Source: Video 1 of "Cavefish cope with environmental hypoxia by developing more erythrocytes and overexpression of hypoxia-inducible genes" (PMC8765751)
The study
The authors compare two forms of one teleost species, the surface-dwelling form (surface fish) and the eyeless cave-dwelling form (cavefish, Pachón population), asking whether their blood cells, blood-forming regions and responses to low oxygen differ during early development.

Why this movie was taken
It is one of a pair, one per form, used for direct observation of circulating blood cells; this one is the surface fish. The larva is untreated, about 36 h post-fertilisation, immobilised with tricaine in water on a concave slide. At this stage the circulation is still partly open, and blood cells can be seen over the yolk in the Duct of Cuvier, which lies between the posterior cardinal vein and the heart. Single panel, transmitted light, no fluorescent marker or stain mentioned for live imaging. Methods give ×50 magnification and 10 s recordings; no clock or scale bar is visible in the frames supplied, and the clip's playback speed is not stated.

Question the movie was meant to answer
What can be seen of blood cells over the yolk of a surface fish larva: how many, where, and how do they move?

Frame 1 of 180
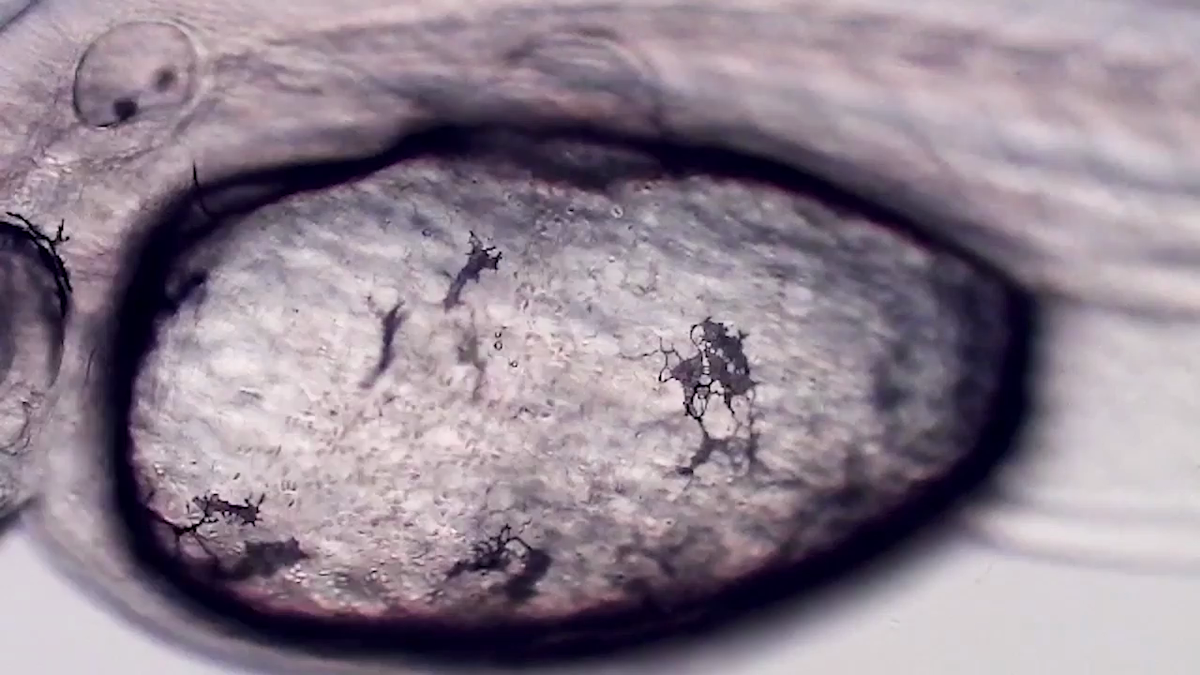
In this surface fish larva at about 36 h, the circulation is a simple loop: the heart pumps blood into arteries, the cardinal veins collect it, and the Duct of Cuvier carries it across the yolk back to the heart. In teleosts of this age the duct is typically a broad, shallow channel rather than a narrow tube, so cells spread out over the yolk and can be seen singly. Most of them are probably primitive erythrocytes, though without a marker cell type cannot be assigned. The movie asks how many cells travel this route, where and how, as a reference for the cavefish.

The larva lies on its side, with the pigmented eye and the ear vesicle with its two otoliths marking the head end, and the heart expected in the narrow region between head and yolk. Many small, often elongated specks lie over the anterior and lower yolk, thinning toward its posterior and dorsal parts, which fits blood cells spread through the duct; some may be yolk or skin texture, and only movement will separate them. The large branched dark cells are melanophores, useful as fixed landmarks. One frame cannot show flow, its direction or the heartbeat.

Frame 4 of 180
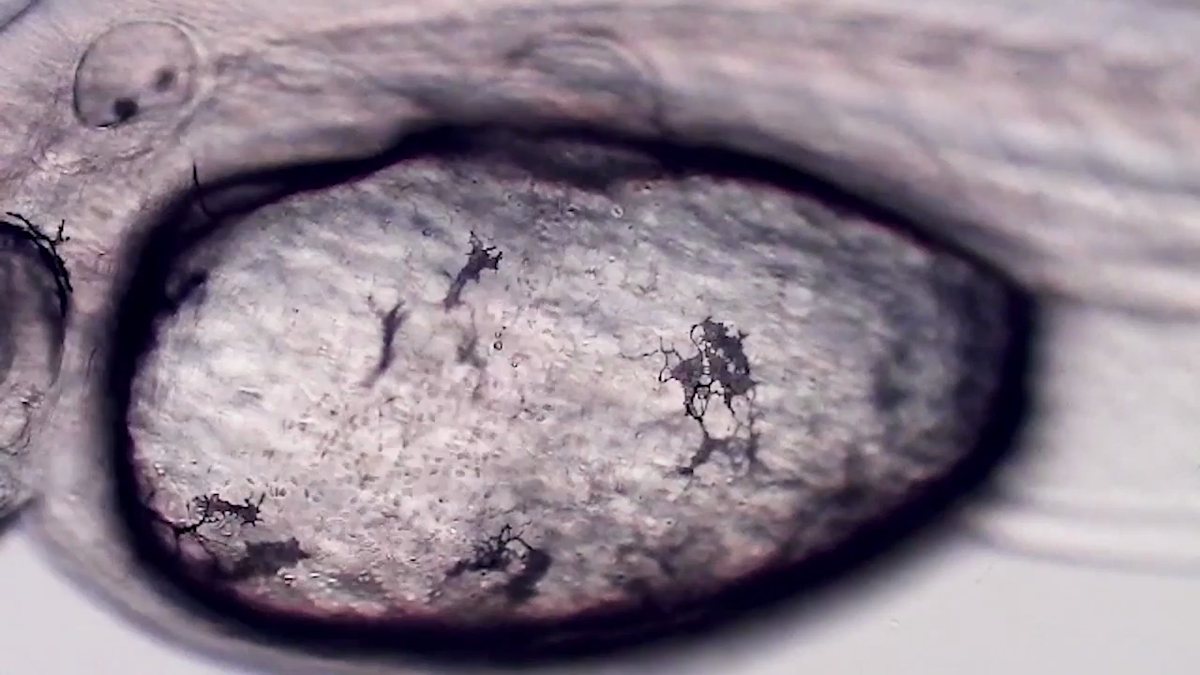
Blood is streaming through the Duct of Cuvier toward the heart. Cells come in at the dorsal yolk margin, just behind the slender melanophores, run ventrally, then turn headward as they spread over the middle and anterior-lower yolk. The melanophores and yolk outline stay put, so the larva itself has not shifted. This confirms that most specks are circulating cells in a broad, shallow channel. Even a comb-like row of cells beside the anterior-ventral melanophore is travelling, advancing toward it by nearly half a cell length per frame.

Flow is fastest at the narrow dorsal inlet, just under one cell length per frame, and roughly half that over the broad sheet, as expected where a stream widens. The sheet keeps a steady speed across these frames. Only the cells closest to the front of the yolk begin to slow, perhaps because the heart briefly takes in less blood; no heartbeat is visible yet to test that.

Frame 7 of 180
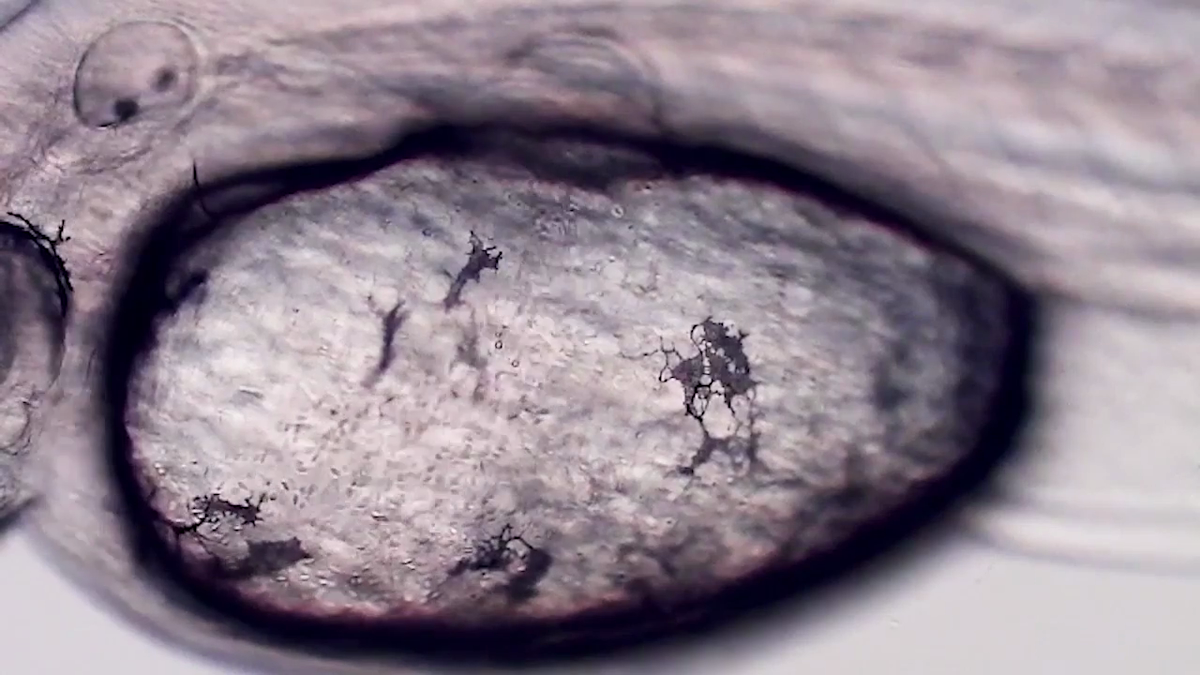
Blood near the heart nearly stops while the rest of the Duct of Cuvier keeps flowing. Cells at the front of the yolk, around the anterior-ventral melanophores, slow to a small fraction of their earlier speed, and the comb-like row loses speed as it reaches the upper of these. Farther back, the broad sheet moves headward and ventrally at almost its former pace. The pause is therefore local to the last stretch before the heart, which points to the heart's intake changing and not to a weaker supply from the cardinal vein.

The sheet has a recognisable anterior limit: cells are crowded over the middle and anterior-lower yolk, but few or none cross the anterodorsal yolk. Near that limit the cells travel obliquely, from dorsal-posterior to anterior-ventral, roughly parallel to the edge. Blood is therefore probably confined there by a vessel boundary, or simply follows a streamline that never carries it into the anterodorsal yolk.

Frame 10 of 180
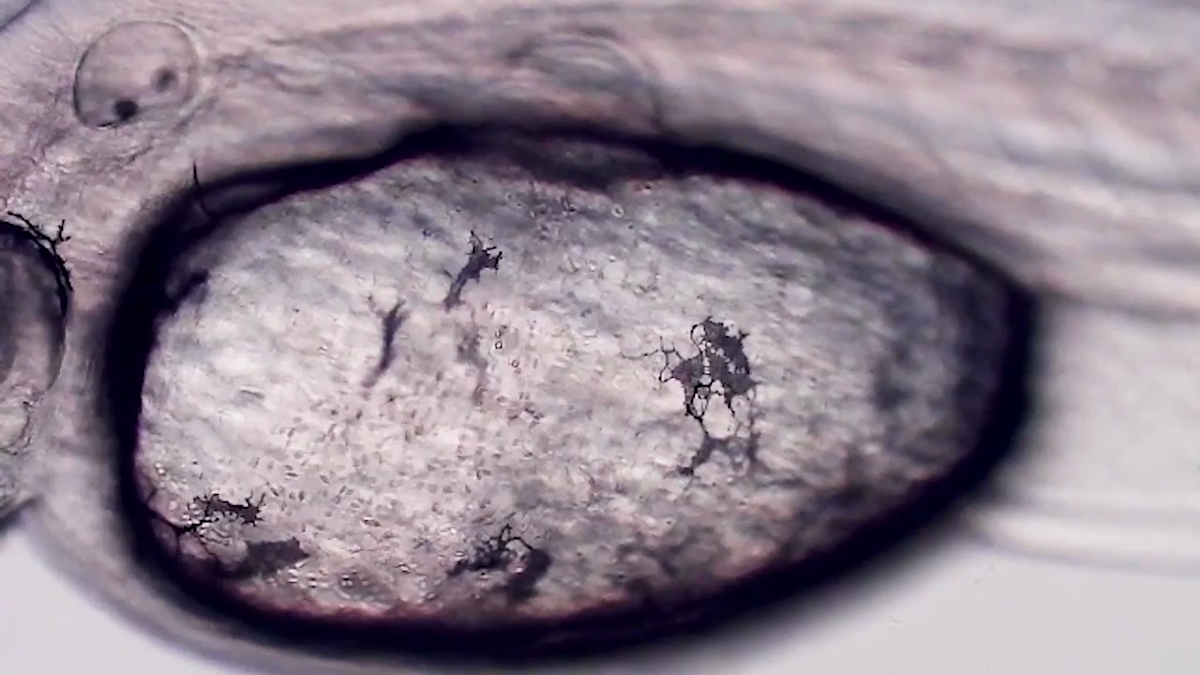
The heart makes its first visible stroke, and inflow near it picks up at the same moment. The front of the yolk, next to where the heart should lie, holds still at first and is then pushed tailward abruptly within about two frames, while the eye and anterior melanophores stay in place, so the larva has not drifted. A heart chamber filling or changing shape against the soft yolk could do this. The margin has not yet returned, so a rhythm is unproven.

Blood cells around the anterior-ventral melanophores, almost stationary just before, speed up again as the margin moves. That timing would fit an atrium that relaxes and refills, pressing on the yolk as it draws blood in, but no chamber is resolved. The broad sheet behind them keeps flowing headward and ventrally at an almost unchanged speed, so the change is confined to the stretch nearest the heart. The anterodorsal yolk remains nearly free of cells, supporting the limit proposed there.

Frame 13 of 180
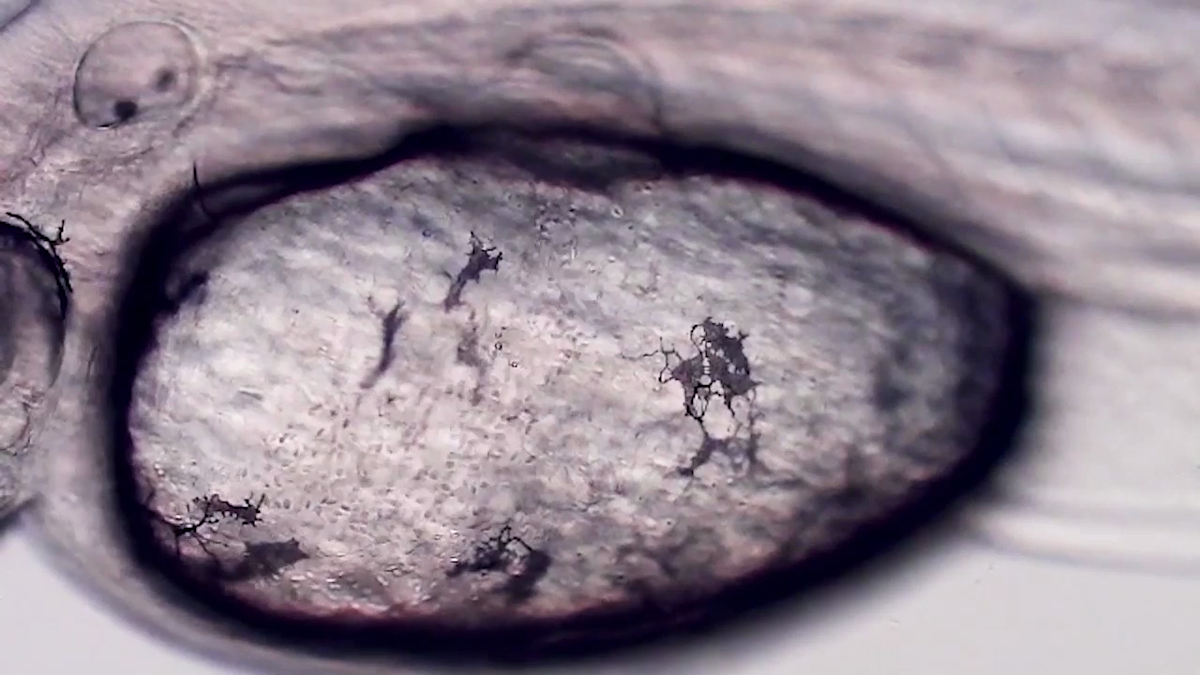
The heart region has now let the yolk spring back. The anterior yolk margin, displaced toward the tail in the previous interval, moves forward again, quickly at first and then more slowly, while the eye and melanophores keep their places. This out-and-back movement supports a beating heart chamber deforming the soft yolk rather than drift, although one excursion does not establish a rhythm.

Blood keeps running fast into the heart while the margin settles. Cells around the anterior-ventral melanophores move at or near their full speed, much faster than just before the push, so inflow does not stall during this recovery. The broad sheet also continues steadily toward the heart; its larger jump at the start of the interval reflects a skipped time step in the recording and not a surge. Inflow is therefore strong during and after the push, as expected if the atrium is relaxed and refilling, though that phase assignment is a guess. The anterodorsal yolk stays nearly free of cells.

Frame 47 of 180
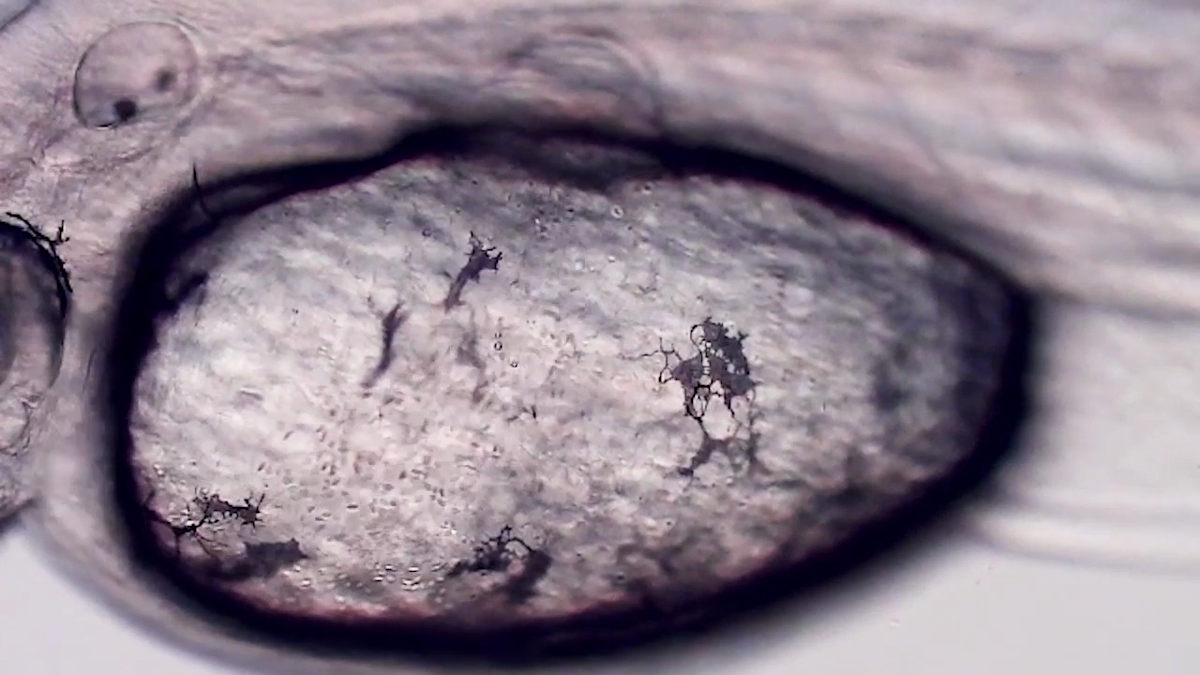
The heart is beating repeatedly against the yolk while blood keeps crossing the Duct of Cuvier. The anterior yolk margin lies forward through the middle of this cycle, is pushed tailward quickly near its end, then starts forward again. The eye and melanophores hold still. This repeats the earlier excursion, so a rhythmic heartbeat is now the best reading. One cycle takes about a dozen frames. If the 180 frames represent the 10 s recording in real time, that is roughly 1.6 beats per second, but the playback speed is unknown.

The blood cells have much the same distribution as before and stream headward and ventrally at a nearly constant speed, so the route is steadily supplied. Only the cells nearest the heart pulse. Around the anterior-ventral melanophores they almost stop for about four frames while the margin lies forward, then run on again around the moment it is pushed back. Atrial contraction probably blocks entry just before the push, and relaxation reopens it, but no chamber is resolved.

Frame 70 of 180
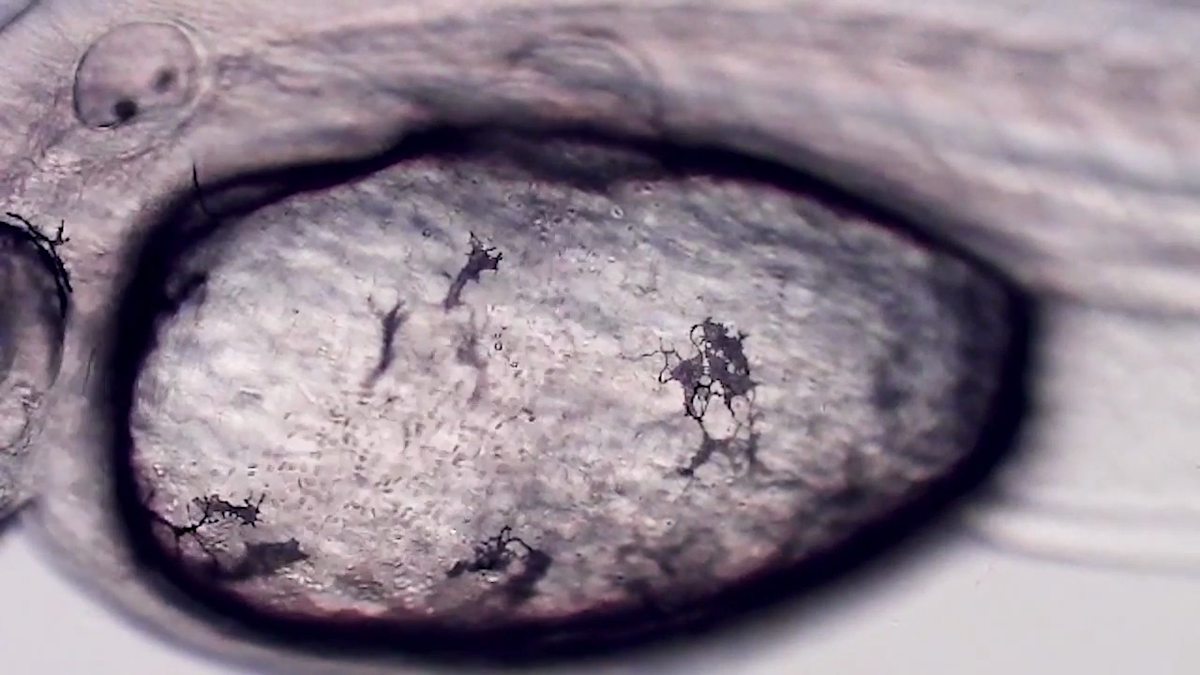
The heart keeps its rhythm, and the Duct of Cuvier keeps delivering blood. The anterior yolk margin stays forward for most of this cycle, is pushed tailward quickly near the end, then relaxes forward. This is the same uneven stroke as before, and its timing fits two cycles of about a dozen frames since the last view, so the beat looks regular.

The sheet continues toward the heart, headward and ventrally, as expected for return from the cardinal vein. Cells along its anterior edge, above the anterior-ventral melanophore, travel about a third of a cell length per frame, slower than those entering at the dorsal inlet. Widening of the stream probably explains much of this, with wall drag a possible addition at the edge.

The front of the sheet repeats its pause: cells nearest the heart almost halt for about four frames before the push and then move on with it. The population remains numerous over the middle and anterior-lower yolk and sparse anterodorsally, with no build-up or depletion, so inflow and outflow are probably balanced over each beat.

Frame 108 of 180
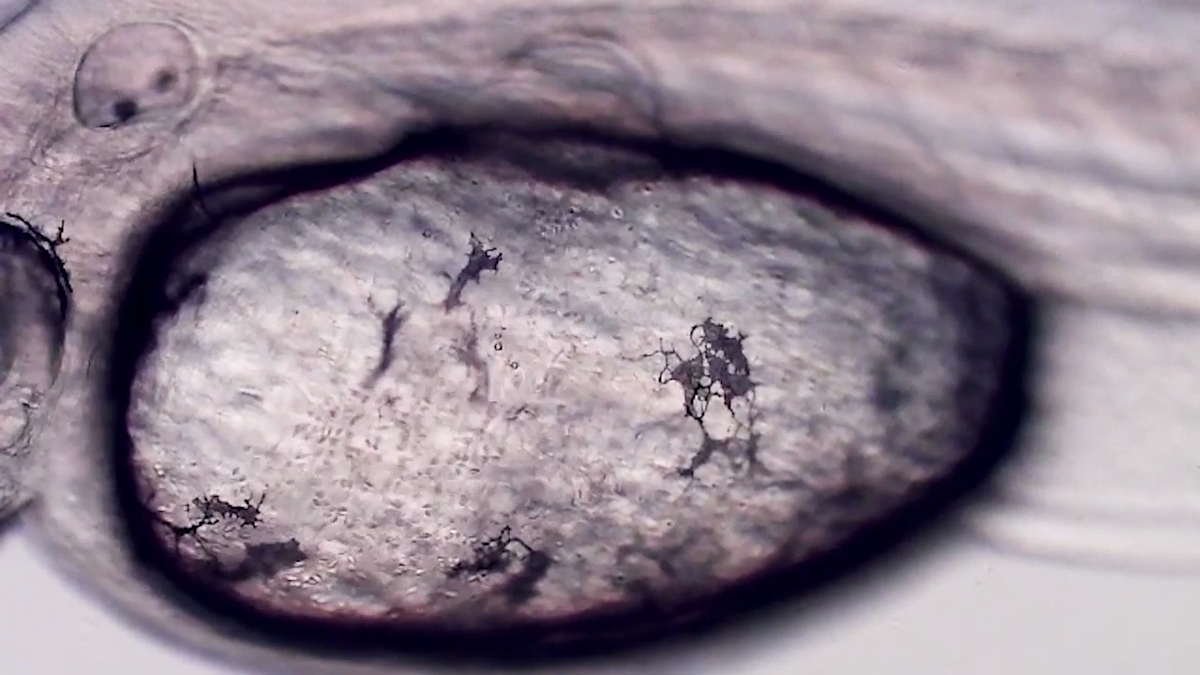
The heart is still beating regularly, and the Duct of Cuvier remains supplied with blood. The anterior yolk margin lies forward early in this cycle, is pushed tailward over a few frames near its middle, then relaxes forward more slowly. The timing fits about three dozen-frame cycles since the last view, with no obvious missed beat.

Blood cells still crowd the middle and anterior-lower yolk and largely spare the anterodorsal part, so the route has not visibly shifted, filled up or drained. The sheet flows toward the heart at a steady pace; its apparent leap around the push is a skipped time step in the recording. Nearest the heart the flow does pulse: a short row of cells beside the branches of the anterior-ventral melanophore waits just before the push, then runs forward with it, and inflow is easing again by the end. Perhaps the atrium expands against the yolk as it fills, drawing blood in, and then contracts and shuts it off. No chamber is resolved, so this remains a guess.

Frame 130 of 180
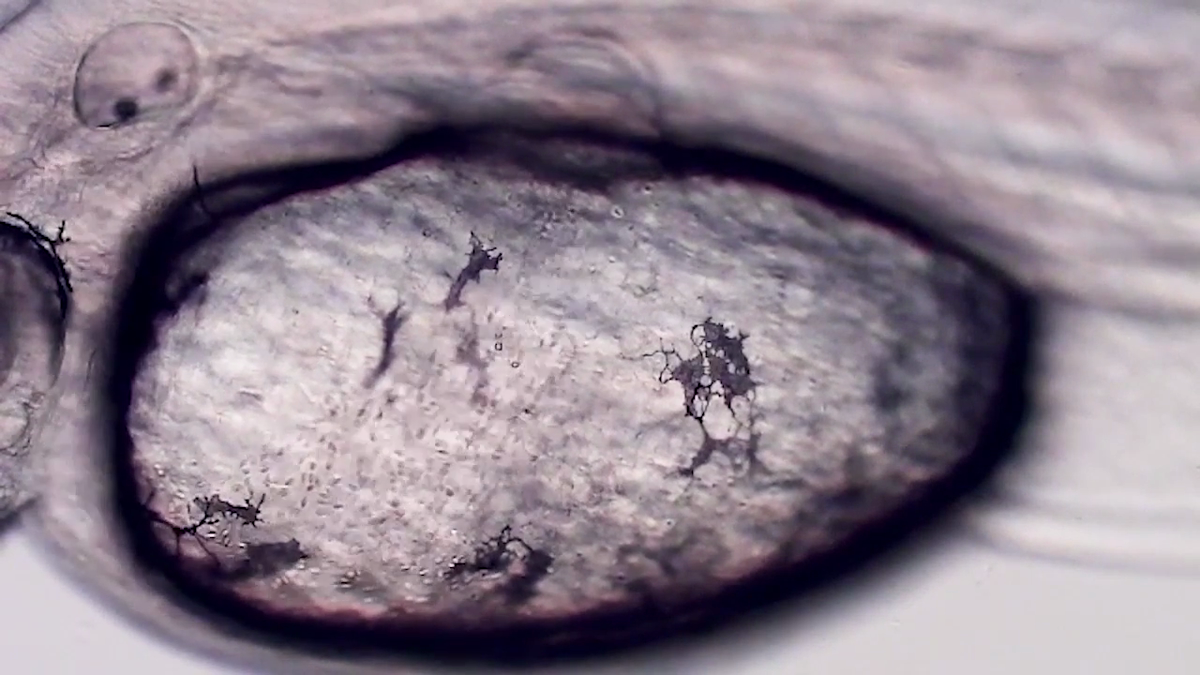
The circulation holds a steady state: the heart still beats against the yolk at an unchanged pace, and the Duct of Cuvier stays full of blood cells. The anterior yolk margin rests forward, is pushed tailward abruptly near the middle of this cycle, then recovers more gradually, fitting about two dozen-frame cycles since the last view.

Blood cells keep to the same territory, with no visible build-up or loss, so inflow and outflow probably still match. One elongated mark on the sparse anterior yolk stays in place throughout and is better treated as a surface feature than a circulating cell.

As the margin recovers, a fresh group of cells appears between the anterior-ventral melanophores, filling the gap that leads toward the heart. The cells above them keep advancing headward and ventrally and do not halt after the push. Blood therefore reaches the anterior-ventral yolk while inflow is open, and this gap is one of the last places where cells can be seen before they pass behind the yolk's dark rim.

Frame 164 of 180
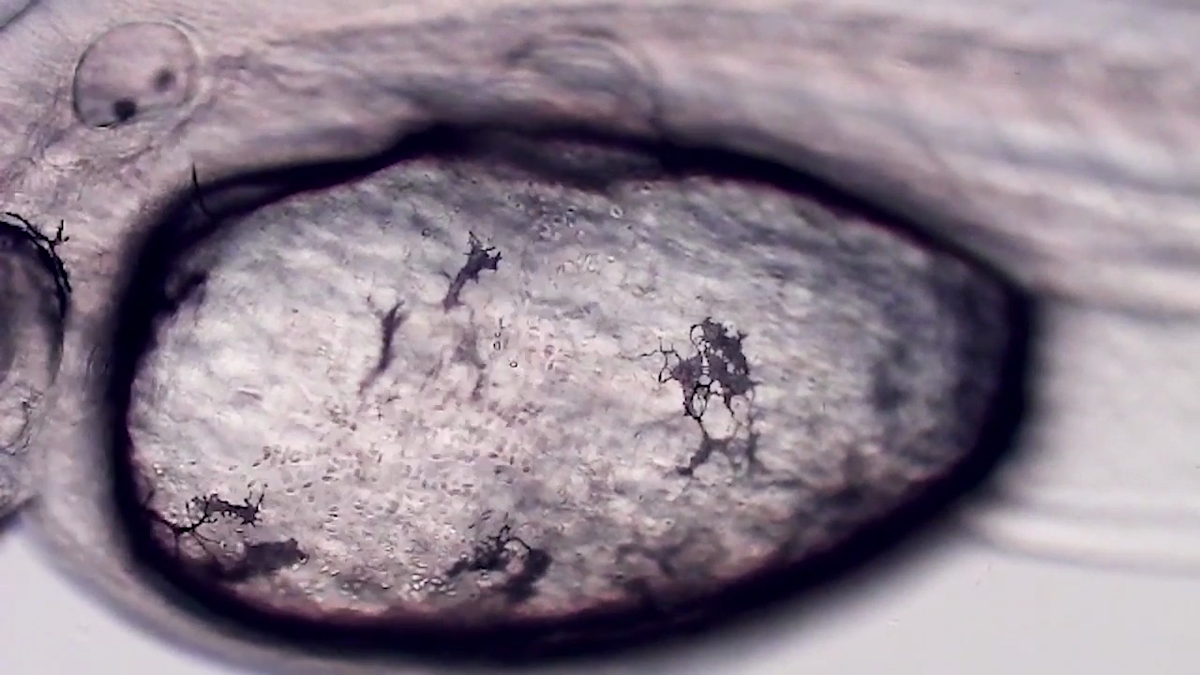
The circulation remains in the same steady state: the heart beats at an unchanged pace, and the Duct of Cuvier still carries many blood cells. The anterior yolk margin rests forward early in this cycle, is pushed tailward near its middle, then returns over the next few frames, which fits about three dozen-frame cycles since the last view.

Blood cells form a loose oblique band above the anterior-ventral melanophore, marking the edge of the cell-rich sheet. The cells in it all travel headward and ventrally, along the edge and not across it, and others follow behind, so the edge stays in place while its cells turn over. A channel boundary or a stable streamline could both keep it there. Many bright ovals lie between the two anterior-ventral melanophores around the push, and few remain by the end, so they are passing cells and not surface texture.

The band moves at much the same speed before, during and after the push. Whatever pulse the heart imposes is barely felt this far back.

